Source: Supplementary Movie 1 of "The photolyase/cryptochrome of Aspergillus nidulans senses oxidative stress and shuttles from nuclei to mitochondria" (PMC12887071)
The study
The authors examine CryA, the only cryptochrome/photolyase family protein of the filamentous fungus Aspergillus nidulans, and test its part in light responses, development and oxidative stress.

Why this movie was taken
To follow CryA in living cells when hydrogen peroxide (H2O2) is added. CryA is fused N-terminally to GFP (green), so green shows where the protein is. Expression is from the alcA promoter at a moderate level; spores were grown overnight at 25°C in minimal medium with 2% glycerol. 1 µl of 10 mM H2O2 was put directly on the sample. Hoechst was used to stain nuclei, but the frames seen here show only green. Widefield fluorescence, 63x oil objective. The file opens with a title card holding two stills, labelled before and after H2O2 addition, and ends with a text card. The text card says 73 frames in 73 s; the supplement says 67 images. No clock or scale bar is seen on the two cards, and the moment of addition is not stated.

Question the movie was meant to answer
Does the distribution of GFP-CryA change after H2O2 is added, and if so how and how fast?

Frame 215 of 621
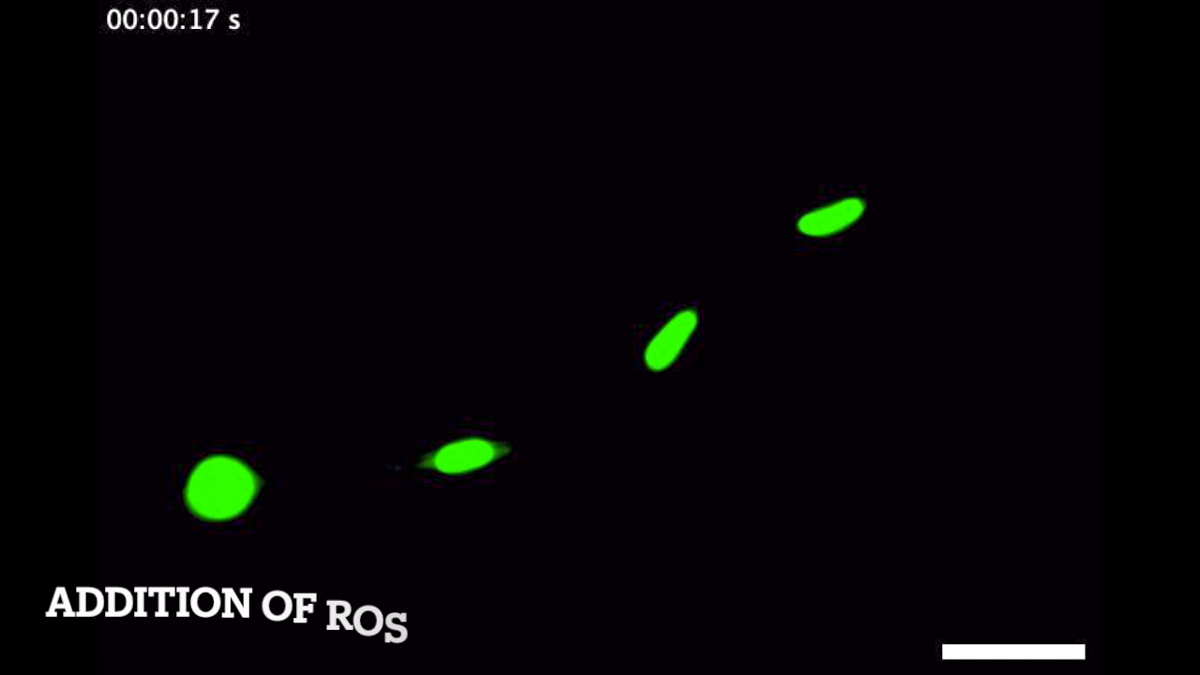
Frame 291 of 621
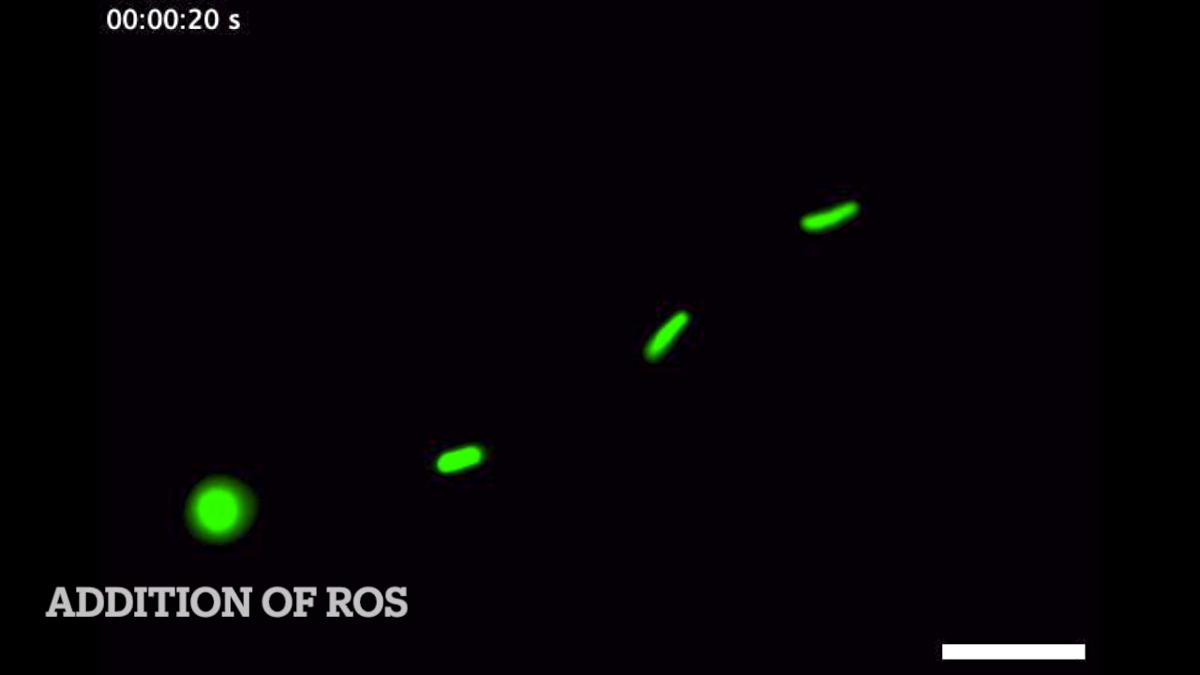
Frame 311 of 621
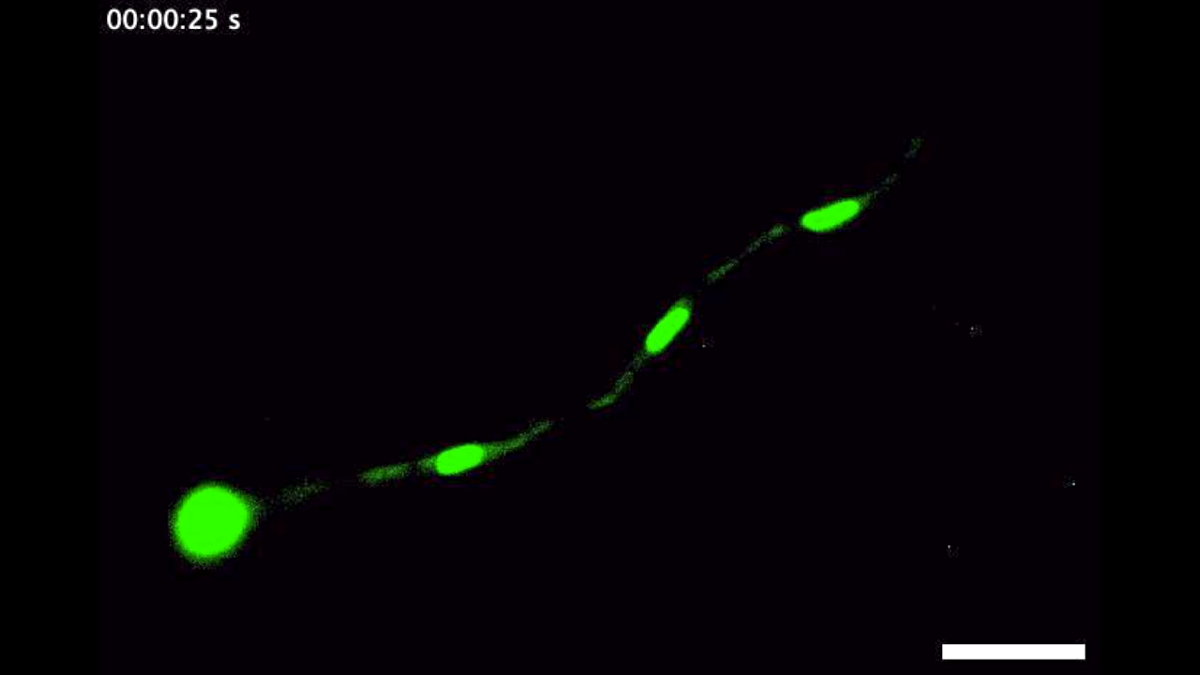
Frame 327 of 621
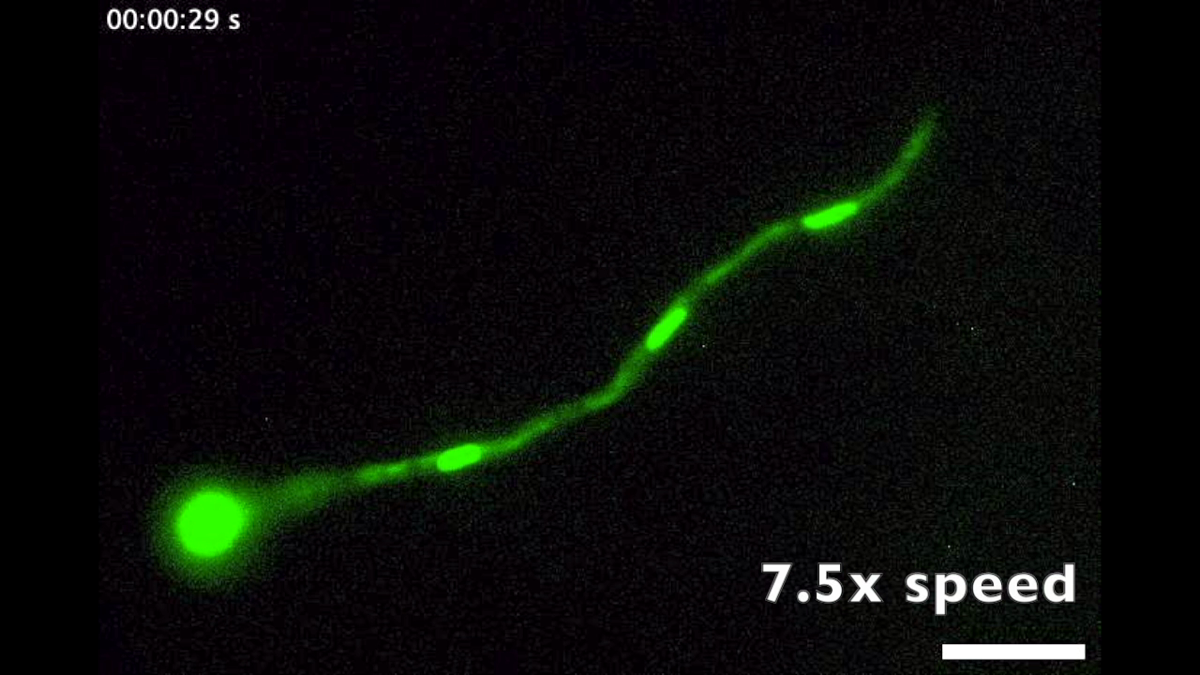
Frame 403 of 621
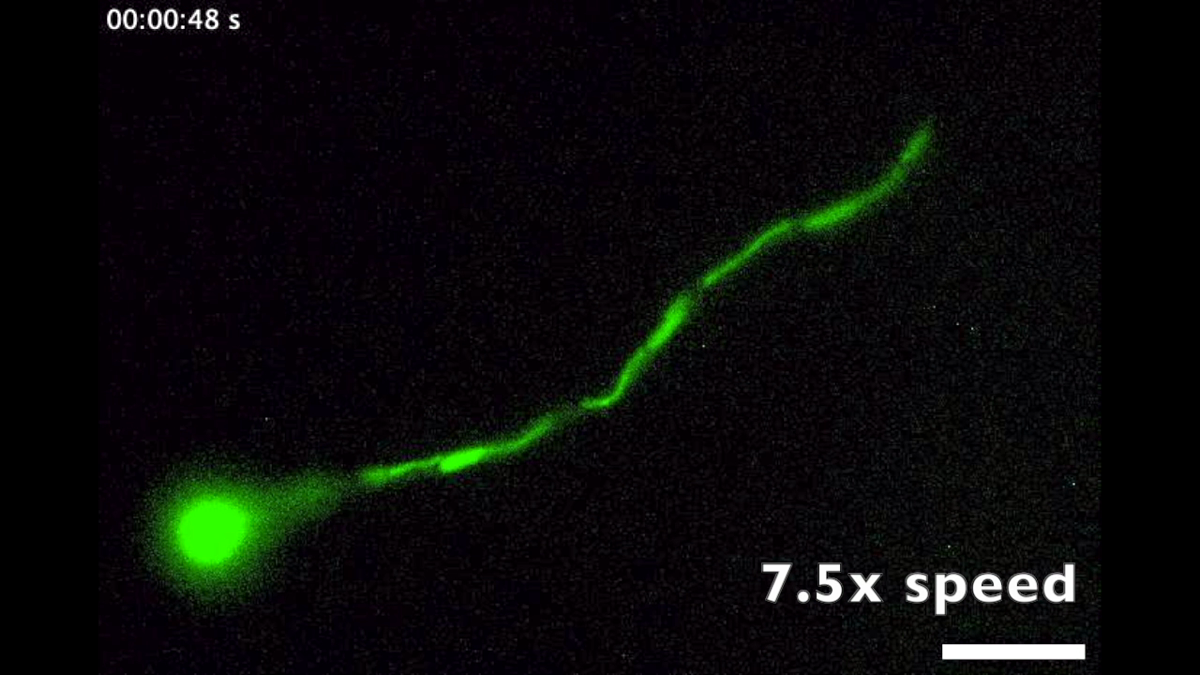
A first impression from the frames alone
Threads appear along almost the whole hypha at about the same time, rather than spreading out from each nucleus. Seen: at frame 291 no threads are displayed. At frame 311 (25 s) broken segments lie in the neck, between the nuclei and beyond the farthest nucleus, and by frame 327 (29 s) they form a nearly continuous strand. No bright front moves away from a nucleus in the sampled frames. Known: this is too fast for new protein synthesis, and free protein can diffuse several micrometres in a few seconds. Inference: either export and diffusion are faster than the 1 s sampling, with thread capture close behind, or part of the rise comes from an existing dilute cytoplasmic pool binding in place before nuclei contribute much. The second reading fits threads rising at 24-25 s while visible nuclear loss begins only from about 35 s, although nuclear saturation could hide earlier loss.

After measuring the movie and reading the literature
Peroxide threads: sudden onset partly a display effect
In the one filament filmed, a tagged protein shows up on threads along the whole cell after peroxide, but changing contrast settings make much of the sudden start, and the movie cannot show whether the protein spread from the nuclei or was already in the cytoplasm.

What cannot be tested comes first. This is one hypha in one movie. There is no fixed-scale raw data, no drop-without-peroxide control movie and no way to mark one pool. The question of where the protein on the threads came from therefore stays open.

The reader saw threads of GFP-CryA appear along almost the whole hypha between 20 and 25 s, with no front leaving a nucleus. The threads are there, but their sudden beginning is not safe to read. Each source frame has its own display range: from 18 to 28 s sampled background is exactly zero while the bright end jumps. Frame 291, the 'no threads' starting point, is rendered dark. Signal between nuclei is displayed at 16, 18 and 19 s, vanishes at 20-21 s and returns at 22-23 s. One differently scaled, motion-blurred frame at 15 s shows the whole filament to its tip.

Contrast is probably not everything. Comparing window pairs along the hypha, about 30% change brightness order between 16-19 s and 27 s, but only 20 of 401 differ at 23 s and 2 of 605 at 25 s. Contrast cannot reverse rank, so something else changed between 19 and 23 s. Two results limit this. Only 1 of 5 flank-to-mid-gap comparisons reverses clearly by 25 s, and that one holds in 3 of 5 window positions. Blurring late frames heavily also restores the early order, so haze or focus is a possible cause. A real gain remains likelier because the paper's separate stills show mitochondrial overlap after peroxide.

Does the missing front point to a cytoplasmic source? No. A simple calculation, assuming a 10 µm bar, has fast protein (10 µm2/s) even out between nuclei in 3-5 s, the same seconds in which most of the tip-side half is clipped. Slow spread starting after 20 s is disfavoured. Nuclear loss at 35 s is no evidence, because nuclei sit at the display ceiling until about 43-45 s. A spore-side lead before 25 s is mostly explained by clipping at 23-24 s.

The paper reports exit and mitochondrial arrival within seconds and argues against new synthesis; its model draws nuclear CryA moving. I found no plot of how threads fill in the figures, legends and supplements listed. Nearest outside work opened is synchronous BAX recruitment from cytosol.

My reading: fast release, diffusion and capture, about 60%; cytoplasmic pool first, about 20%; no real gain in this window, about 12%.

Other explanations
1. Existing dilute cytoplasmic pool binds first, about 20%. For: the whole hypha to the tip is visible at 15 s (frame 181), about 50 against local background 9-19 with nuclei clipped at 255; flank signal from 0 s. Against: 1 frame only, a motion-blurred double exposure with widefield haze, timing relative to addition uncertain, pool at most about 16% of the clipped nuclear level.

2. No real thread gain in 20-25 s; contrast plus changing haze or focus, with real gain later, about 12%. For: blur of sigma 12-16 px reproduces the early order, and 3 of 5 flank comparisons do not reverse. Against: such blur is large next to nuclei about 15-25 px wide that look sharp at 283, and order changes at about 30% of window pairs.

3. Spore-to-tip progression, about 5%. For: AUC 0.74-0.89 before 25 s. Against: order at 303-307 already matches 319, so clipping suffices there; nuclei fade tip first.

4. New synthesis, under 1%: established timing, and the authors call it unlikely.

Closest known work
Nearest: PMC12887071 (source, opened): same event and movie; reports speed and destination, not how threads fill along the hypha.
Nearest outside it: PMC5589231 (opened, passages): BAX recruitment to mitochondria starts nearly synchronously within a cell; same kind of whole-cell capture, but from a cytosolic pool, in human cells, hours after the stimulus.
PMC4488483 (opened, passages): A. nidulans NirA accumulates in nuclei in under a minute, with a methionine-oxidation switch in its export signal; same organism and speed, opposite direction, no mitochondria.
PMC11653698 (opened by keyword; only reference-list hits; not used as evidence).
PMC3869923 (not opened; abstract only): importin patches moving in A. nidulans hyphae.
Left as new: only an untested question, which pool fills the threads first.

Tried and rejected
My first claim that the N2-N3 reversal proves a real thread gain was narrowed: it holds in 1 of 5 flank comparisons and 3 of 5 window positions, and a blur of sigma 12-16 px can mimic it. My first weight on a spore-side lead was lowered after the concordance test. Nuclear-edge calibration across frames was not usable; only edge descriptors were measured because nuclei are saturated. Drift as cause: path offsets are 0-3 px from 303 on where signal exists. Uneven background as the cause of distal catch-up: local background is zero at 311-323. The distance-to-nucleus partial correlation detects simulated fronts (-0.56 to -0.96 unclipped) and gives +0.1 to +0.2 at 311-327, but its reference is a later frame and its noise is simple, so it shows only that no relative gradient remains after 25 s. Searches found no paper separating nuclear from cytoplasmic source in such transfer.

